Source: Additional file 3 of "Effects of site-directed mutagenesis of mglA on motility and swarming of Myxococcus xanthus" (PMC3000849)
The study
The authors make point mutations in mglA, which encodes a small Ras-like GTPase of the soil bacterium Myxococcus xanthus, and test their effects on protein level, localization, gliding, swarming and development. M. xanthus moves over surfaces without flagella, by A-motility (individual cells) and S-motility (type IV pili, normally needing close cell contact).

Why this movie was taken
It shows the ΔmglBA deletion strain (DK6204), the parent into which mglA alleles are introduced, for comparison with wild type and the mutants. Methylcellulose substitutes for cell-cell contact, so S-motility can be followed in separate cells. Cells settled on a slide for 20 min, were overlaid with 0.5% methylcellulose in half-strength CTPM medium, and incubated at 32° for 30 min before filming. Single grayscale panel; no fluorescent marker; the dark rods are bacteria. The Methods give 200× magnification and one image every 30 s for 30 min (61 time points), but this file has 37 frames, so its exact timing is unsure. No clock or scale bar.

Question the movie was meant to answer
How, if at all, do individual cells without mglBA move in methylcellulose?

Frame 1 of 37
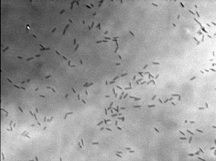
Each dark rod is a *Myxococcus xanthus* cell lacking both mglA and mglB, held near a surface under viscous methylcellulose. Work on wild type shows that MglA is a GTPase switch which, in its GTP-bound form, marks the leading pole. MglB, its GTPase-activating partner, concentrates at the lagging pole and keeps active MglA away from it [PMC7519303]. That polarity directs type IV pili, which extend from the front, attach and retract to pull the cell (S-motility), and it also supports the adhesion-linked motors of A-motility. When the Frz pathway swaps the poles, the cell reverses. Without MglA and MglB, the cells may still have parts of the motors but lack the switch that coordinates them. Because methylcellulose replaces the neighbour contact pili normally need, the film asks whether separate cells can still make net progress or only jerk, reverse or stay put.

In this image, the cells are intact rods without shared alignment. Many lie singly; others form loose groups, including a larger one near the centre, or touch end to end in bent pairs, some perhaps recently divided sisters. There are no aligned, moving-raft-like groups, but a still frame cannot reveal motility.

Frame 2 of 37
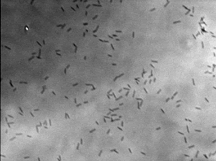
The cells cannot be followed from the opening image to this one, so the pair says almost nothing about how cells without MglA and MglB move. Bent pairs, contacts and most rods across the field are in new places at once, while the dark clump at upper right and a few isolated rods, such as one right of the upper-middle cluster and one at lower right, lie nearly where they were. So wide a rearrangement with the debris fixed is hard to credit to cells in one short interval. The opening image is more likely a still from another moment, and this frame the first usable time point.

Here the cells still lie singly or in loose contacts without a common heading. A rod at upper right is about half again as long as most, either a cell near division or two cells in line. If pili act in these cells, they may do so rarely and without a fixed pole: elsewhere, about two-thirds of cells lacking only MglA showed no pili [PMC7519303], and labelled pili appeared sporadically at both poles [PMC7668184].

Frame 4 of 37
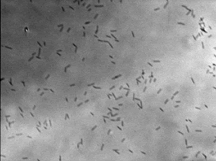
The cells mostly turn about a point, but a few also shift, in steps rather than sustained runs. A rod just right of the central group swings the same way twice in succession, through a large angle, with its centre almost fixed, as expected if one part of the cell is held while the rest is free. A lone rod farther right tilts slightly the opposite way, and many neighbours hold still, which argues against a common flow. Another rod near the right edge shifts by somewhat less than a cell length, then nearly stops.

Such step-and-stall movement would fit occasional pilus retraction without a stable leading pole, although pili are scarcer when MglA is missing: only about a third of such cells showed any [PMC7519303]. Brownian motion of loosely tethered cells remains open too, because no cell clearly keeps advancing along its long axis.

Some loose contacts open or slide, while a bent pair in the upper left keeps its shape, perhaps joined sisters or firmly attached cells.

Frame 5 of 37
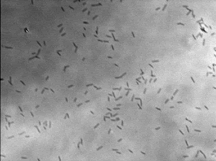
The cells' movement is now more clearly lengthwise, in single short steps with no shared direction. In the small group right of centre, one rod has shifted leftward by almost a cell length, roughly along its own axis, and its neighbour about half as far the opposite way, while three rods beside them barely move. A lone rod below the central group also slides a short way lengthwise. Such opposed steps beside still cells rule out a common flow and would suit brief pilus pulls from poles with no fixed front. They do not prove active motility, because a rod also diffuses more easily along its length than sideways.

Contacts are just as short-lived: in the upper middle, the end cell of a chain comes away, and an angled pair at upper left seems to open, so these were probably not undivided sisters. Some isolated rods hold position and angle, probably because they are firmly attached.

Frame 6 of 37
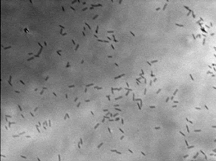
The cells keep changing position without keeping a direction. In the small group right of centre, the two rods that stepped apart last time, if matched correctly, now move back toward each other by half a cell length or more, while the three beside them again barely move. Such backtracking is what frequent reversal or pulls from alternating poles would give, but diffusion of loosely held rods would do the same, and reversals faster than the frame interval would be missed. A nearby lone rod probably turned and shifted by about a cell length.

At upper left, contacts remake themselves: a bent pair separates into two rods, and in the branched cluster one rod comes off the junction while another now touches a neighbour end to end. Two of three nearby rods swing to new angles. A tight V-shaped pair close by holds its shape, so attachment differs between cells. Contact brings no visible alignment or joint travel.

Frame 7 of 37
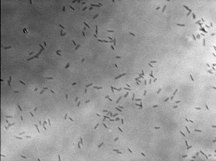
The cells now take some of the longest single steps so far, still without a common heading. In the open area above the central group, a lone rod lying crosswise appears to move about one and a half cell lengths along its axis, while the short rod just below it only pivots. Below the central group, two rods shift by roughly a cell length, one up and left and the other left, while a rod between them barely moves. If these matches are right, cells lacking MglA and MglB can make more than tiny jerks. Occasional pilus retraction would explain that, but one step is not a sustained run, and diffusion of a newly freed cell remains possible.

Contacts also fail: a three-cell junction near the centre separates into individual rods, an arch of touching cells beside it breaks up and partly re-forms, and a V-shaped pair at lower left opens. The cells were therefore only loosely held together. Other isolated rods stay fixed, which again points to uneven attachment.

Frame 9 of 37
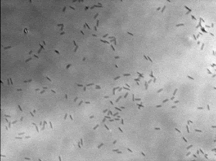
The cells still move in brief steps, but one pair right of centre comes closest so far to a kept direction. Its left rod goes up and left by about a cell length, then about half that; its partner first swings round almost in place, then slides the same way, leaving the two side by side. Pili gripping the neighbour's surface polysaccharide could draw one cell after the other, though diffusion could do this over so few frames. The group just below barely shifts, which argues against flow.

Elsewhere, movement is step and stall. At lower right, a lone rod and one leaving a T-shaped contact each jump roughly a cell length, then hold; the lone rod farther right swings sharply once, then nearly stops.

Contacts remain loose: the branched chain at upper left comes apart, and a V-shaped pair nearby closes into one dark rod. My earlier remark that contact brings no alignment needs softening, since pairs can briefly lie parallel.

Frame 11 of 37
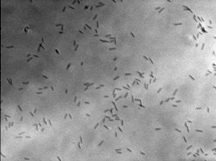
The cells still turn, step and stop, and the pair right of centre loses its shared course. Its left rod now holds while the partner slides back down along its own axis by about half a cell length, so the two end nearly end to end. This weakens my idea of one cell drawing the other.

Some cells seem held at one point. Just below the upper-middle cluster, a rod swings from steep to nearly level in two same-way turns, its centre almost fixed. Its free end could swing passively or be tugged by pili. At upper left, a dark body shrinks to a compact shape, then lengthens at a steeper angle. It is a pair that earlier lay as an open V and folded together, so two cells are turning about their contact rather than one cell tipping off the surface.

Translation remains brief. Left of centre, a rod appears to jump about a cell length to join its neighbour, then stalls. Below the central group, one turns upright, then advances about a length along its axis. Pilus retraction would suit that, but one step cannot exclude diffusion.

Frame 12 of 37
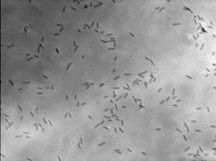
The cells still step and pivot individually, and a few steps run along the cell axis. At upper middle, a steep rod appears to slide down by just over a cell length and now lies beside another upright rod that has barely moved. Left of centre, a lone near-vertical rod drops about one length, while below the central group another rises by somewhat less. These opposed moves suit brief pilus pulls without a stable front, but single steps of loosely held rods could also be diffusion.

Contact can act as a hinge. In the hooked trio at upper left, one rod's free end swings inward while its other end stays against its neighbour; the short third cell shifts the same way, perhaps dragged along or moving independently. The nearby V-shaped pair keeps its angle as the rod above it tips the other way, so attachment still varies from cell to cell. No cell yet shows a sustained run.

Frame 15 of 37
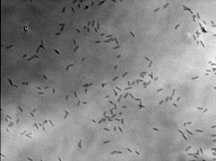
A long cell at upper right probably finishes dividing in this interval. It has been about half again as long as most rods and bends slightly; it now appears as two short rods lying apart, which then touch again as a compact bent body. Two short cells that had been joined end to end would look the same, but the small size of both halves favours sisters.

Elsewhere, the cells take single steps and then stall. In a loose pair near that cell, one rod slides away along its axis, slips partly back to touch its partner, then moves out again. Pulls from alternating poles would do this, but so would diffusion of a loosely held rod. The lone rod below the central group moves rightward by about two-thirds of a length, then holds. At far left, a rod creeps in two steps to touch a dark, folded pair and stays.

The dark body at upper left, formed when the V-shaped pair closed, turns the same way over several frames with its centre nearly fixed, so the two cells turn together. The bent pair left of centre straightens, then kinks at its junction. The hooked trio opens into a zigzag, then folds again, so its contacts are flexible and weak.

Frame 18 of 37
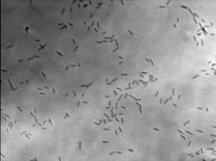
The cells still swing individually about nearly fixed centres, and contacts act as loose hinges. Right of centre, a lone rod steepens the same way at each step, while the nearest rod of the small group below also steepens and the upright rod beside it barely changes. Tugging by pili on partly held cells could do this, but so could rotational diffusion, which can drift one way for a few frames by chance.

In the V-shaped pair above them, one rod flips sharply about its contact point, then the two settle nearly parallel and slightly apart, so this alignment may be accidental. At upper right, the two short rods from the long cell line up end to end, then part by about a cell length. They are most likely sisters separating after division, although no septum can be resolved.

Left of centre, a rod steps toward a bent pair, pauses, then shifts slightly again as that pair opens. The dark folded pair at upper left starts to lengthen as its two cells slide along each other and shifts by about half a length. No run is sustained.

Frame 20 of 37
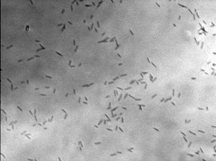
The cells still reverse their steps and swings rather than keep a heading. Below the central group, the lone rod that earlier stepped right now slides left along its axis by roughly a cell length, then creeps a little farther, while the lone rod to its right hardly moves. Pulls from alternating poles would fit such backtracking; axial diffusion remains possible.

Rotation backtracks too: right of centre, the lone rod that had been steepening now tilts toward level in two steps, as does the nearest rod in the group below, while the upright rod there holds. Their earlier same-way turning was therefore not a lasting drive. Near the right edge, a rod levels and then looks shorter, perhaps tipping off the surface.

The nearly parallel pair above slides into an end-to-end line, supporting the idea that its alignment was accidental. At lower left, a tight V-shaped pair holds, then opens abruptly, and a crossed pair at upper left becomes a V, so contacts remain flexible hinges without joint travel.

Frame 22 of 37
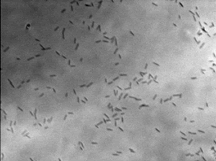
The cells still shuffle, but two lone movers keep a heading slightly longer than before. In the upper-left V-shaped pair, one rod slides rightward past the contact point in two successive steps, about a cell length in all, while its partner stays. The lone rod below the central group, after a pause, creeps left again by about half a length. Repeated pilus pulls from one pole could do this, but so could diffusion along the axis.

The dark folded pair at upper left finishes sliding apart and now lies as two cells in line, still nearly touching, so cells that overlap for many frames can separate again. A V-shaped pair near the bottom now folds into a similar dark rod.

Turning still wanders: right of centre, the two rods that had levelled steepen again, and the upright rod that held swings nearly level. Nearby, the end-to-end pair bends, then parts. Contacts remain loose hinges.

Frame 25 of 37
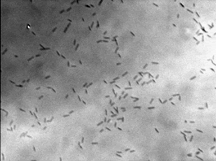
The cells lacking MglA and MglB can keep a direction briefly, though most still hold or pivot. At upper left, a lone rod moves lengthwise away from the V-shaped pair in a step, a near pause and another step, covering roughly one and a half cell lengths while that pair barely shifts. Repeated pulls from one pole could do this without MglA keeping that pole in front, but a few steps cannot exclude axial diffusion.

The arrangement just before the last step matches the opening picture cell for cell. That picture was therefore taken from this point, and the cells have not returned to their starting places.

Opposed movement continues. Right of the central group, a dark body resolves into two rods that slide apart end-on, each by about a cell length, over two frames, then stop. The dark rod near the bottom also reopens, so both were probably overlapping pairs. At far left, one rod of an in-line pair slides off its partner and overlaps a third cell.

Near the upper-left travelling rod, a two-part rod swings as a unit, flexing at its middle and then straightening, so its halves may be attached sisters. Elsewhere, isolated rods hold position, again pointing to uneven attachment.

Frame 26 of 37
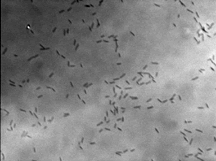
The cells again backtrack and re-pair without any group adopting a heading. At far left, the rod that had slid off its partner onto a third cell moves back along its axis by about a length, leaving the third cell free and lying beside its first partner. Pulling from the opposite pole would do this, but so would axial diffusion while loosely held.

At upper left, the straight two-part rod comes apart: its upper half now lies beside the lower, with both steeper. If this is the body that swung as a unit, my suggestion of attached sisters is weakened, unless they separated just now. Left of the central group, another loosely in-line pair also closes side by side. Pili gripping a neighbour could draw cells together, although chance contact is enough to explain it.

Lone rods still step, one left of centre rising by about a length, while the three-armed contact at upper left barely changes, again arguing against flow.

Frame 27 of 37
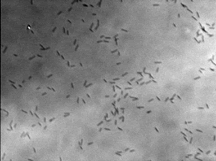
The cells still shuffle singly, but the lone rod right of the upper-middle cluster takes a long step, about one and a half cell lengths up and left, roughly along its axis with a shallow turn. Pilus pulling could do this without MglA, but one interval cannot separate a pull from axial diffusion. The three-armed contact at upper left and a lone rod at lower right barely move, so flow is not carrying the cells.

Contacts mostly loosen. In the upper-middle cluster, the lower rod of the hanging chain appears to come off and swing nearly level, its end now close to the next cell. Overlapping pairs left and right of the central group open into Vs, which weakens the idea that side-by-side closure reflects a lasting pull between neighbours. In the arch right of centre, a V-shaped pair separates while a nearby rod swings upright and joins the remaining end. No group gains a shared heading.

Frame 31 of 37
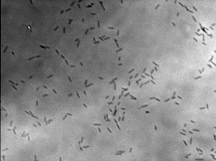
The cells mostly still swing and re-pair, but one lone rod now gives the best case for a kept heading. The rod that took the long step near the upper-middle cluster continues leftward in every frame, roughly lengthwise and turning toward level, and covers about two cell lengths more, over three lengths in all. It can be followed throughout without a rival match. This softens my view that no run is sustained. Repeated pilus pulls from one pole could produce it, so MglA may not be needed for a brief bias; diffusion is a weaker explanation, since few other cells shift by more than about one and a half lengths over as many frames. The whole field also changes about as much in the last step as it usually does over two or three, so images were probably skipped there and the run's last step may have taken longer.

Right of centre, a short rod leaves the branched contact and creeps away by nearly a length, while a neighbour swings in to touch the upright rod, then backs off. Near the right edge, a V-shaped pair opens into a line, holds, then refolds beside a rod that barely moves, which argues against flow.

Several contacts, at upper left and upper middle, straighten into end-to-end chains without advancing together, so end contact does not by itself coordinate these cells.

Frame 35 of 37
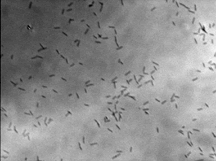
The cells stop travelling and return to stepping, pivoting and swapping neighbours. If I have matched it correctly, the rod with the best run now barely moves near the upper-middle cluster, so its heading did not last. Another lone rod, left of centre, steps left by about a cell length, turns toward level, then holds. Occasional pilus pulls without a stable leading pole could give such brief movement, but diffusion of loosely held cells could too.

Right of centre, one rod leaves an arched pair, after which its former partner meets the next rod in a V that soon opens again. The branched contact there gathers into a compact group and then loosens; the three-armed contact near the bottom separates completely. In contrast, the in-line chain at upper left largely keeps its shape while its end rod swings late. Its contacts are probably firmer, or its cells better attached to the surface, but being joined still brings no joint advance. A lone rod at lower right hardly shifts, again arguing against flow.

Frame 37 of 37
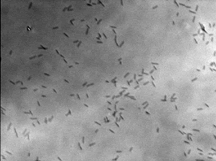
The cells end still shuffling and pivoting without a lasting heading. Right of centre, two rods meeting in a V slide into a cross, then swing into an upright T beside the compact group. Just left of them, a rod holds its place and then swings away from its dark neighbour to lie parallel to another. Pili tugging at neighbours could do this, but so could diffusion of loosely held rods. Below the central group, two rods that had only recently come together hold as one long body, then part again, a broken contact rather than a division. The in-line chain at upper left changes little, and the lone rod at lower right only tilts.

Across the film, separate cells without MglA and MglB take short steps that backtrack or stall: over half of successive larger steps reverse, against under a third in the wild-type film, and only one rod makes a clear run. That fits the lack of a stable leading pole. In the companion film of an A-S- double mutant almost every cell stays fixed, so medium and surface alone need not make cells jiggle. Those cells may be stuck more firmly, however, so pilus pulling is still not shown here.

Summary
In wild type, work elsewhere shows that active MglA marks the leading pole and MglB excludes it from the lagging pole, so pili pull from one end until the cell reverses [PMC7519303]. Cells lacking both pivot, step and swap neighbours throughout frames 2-37, typically shifting about a tenth of a cell length per frame and only now and then half a length or more. Contacts act as hinges: pairs fold over each other, stay overlapped for many frames and reopen. A long cell at upper right splits into two short ones over frames 13-17, probably a division. One lone rod right of the upper-middle cluster held through frames 2-26, ran over three cell lengths in frames 26-31, then stalled. 

Frame 1 is the same image as frame 24, so it is not the start. From frame 2 on, the cells' arrangement drifts steadily away from any given frame, so the order is sound, apart from a probable gap between frames 30 and 31. Frames carry no clock, so minutes are unknown.

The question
Separate cells without MglBA are not frozen, but they move much like random walkers. Over half of successive larger steps reverse, against under a third in the wild-type film, where cells also take steps at least twice as long and keep their headings. This holds if both films have similar frame intervals. A lone lower-right rod stays within about half a cell length from frame 2 to 37 while its angle changes. Still neighbours argue against flow.

The cause remains open. In the companion film of an A-S- double mutant almost every cell is motionless, and T26N cells move less than these, so methylcellulose alone does not explain the movement; but firmer sticking in those films could. Against pili, about two-thirds of cells lacking MglA alone show none [PMC7519303], such cells do not travel on carboxymethylcellulose [PMC7668184], and ΔmglAB colonies look non-motile [PMC2907295]. Yet labelled pili still form sporadically at both poles without MglA [PMC7668184], which could give brief, undirected tugs.

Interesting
Nearly fixed centres with changing angles (frames 2-37, lower-right rod) could mean cells held at one site while the rest swings; in methylcellulose, M. xanthus can be tethered by pilus tips [PMC4731782]. I am fairly sure of the confinement, unsure of its cause. Tracking pivot points in ΔmglBA and ΔmglBA ΔpilA cells would show whether pili drive the turning.

The rod that held its place and then travelled (frames 26-31) may have been released from the surface and then pulled by pili. I am confident of the track, which outpaces nearly all other cells, but not of the motor, because it is one cell. Fast imaging with labelled pili could show whether retraction accompanies release.

The upper-right cell that became two short rods (frames 13-17) suggests cells still divide in the overlay, with sisters meeting and parting again. Confidence is moderate, as two short cells in line would look alike; a membrane dye would show whether a septum was present.

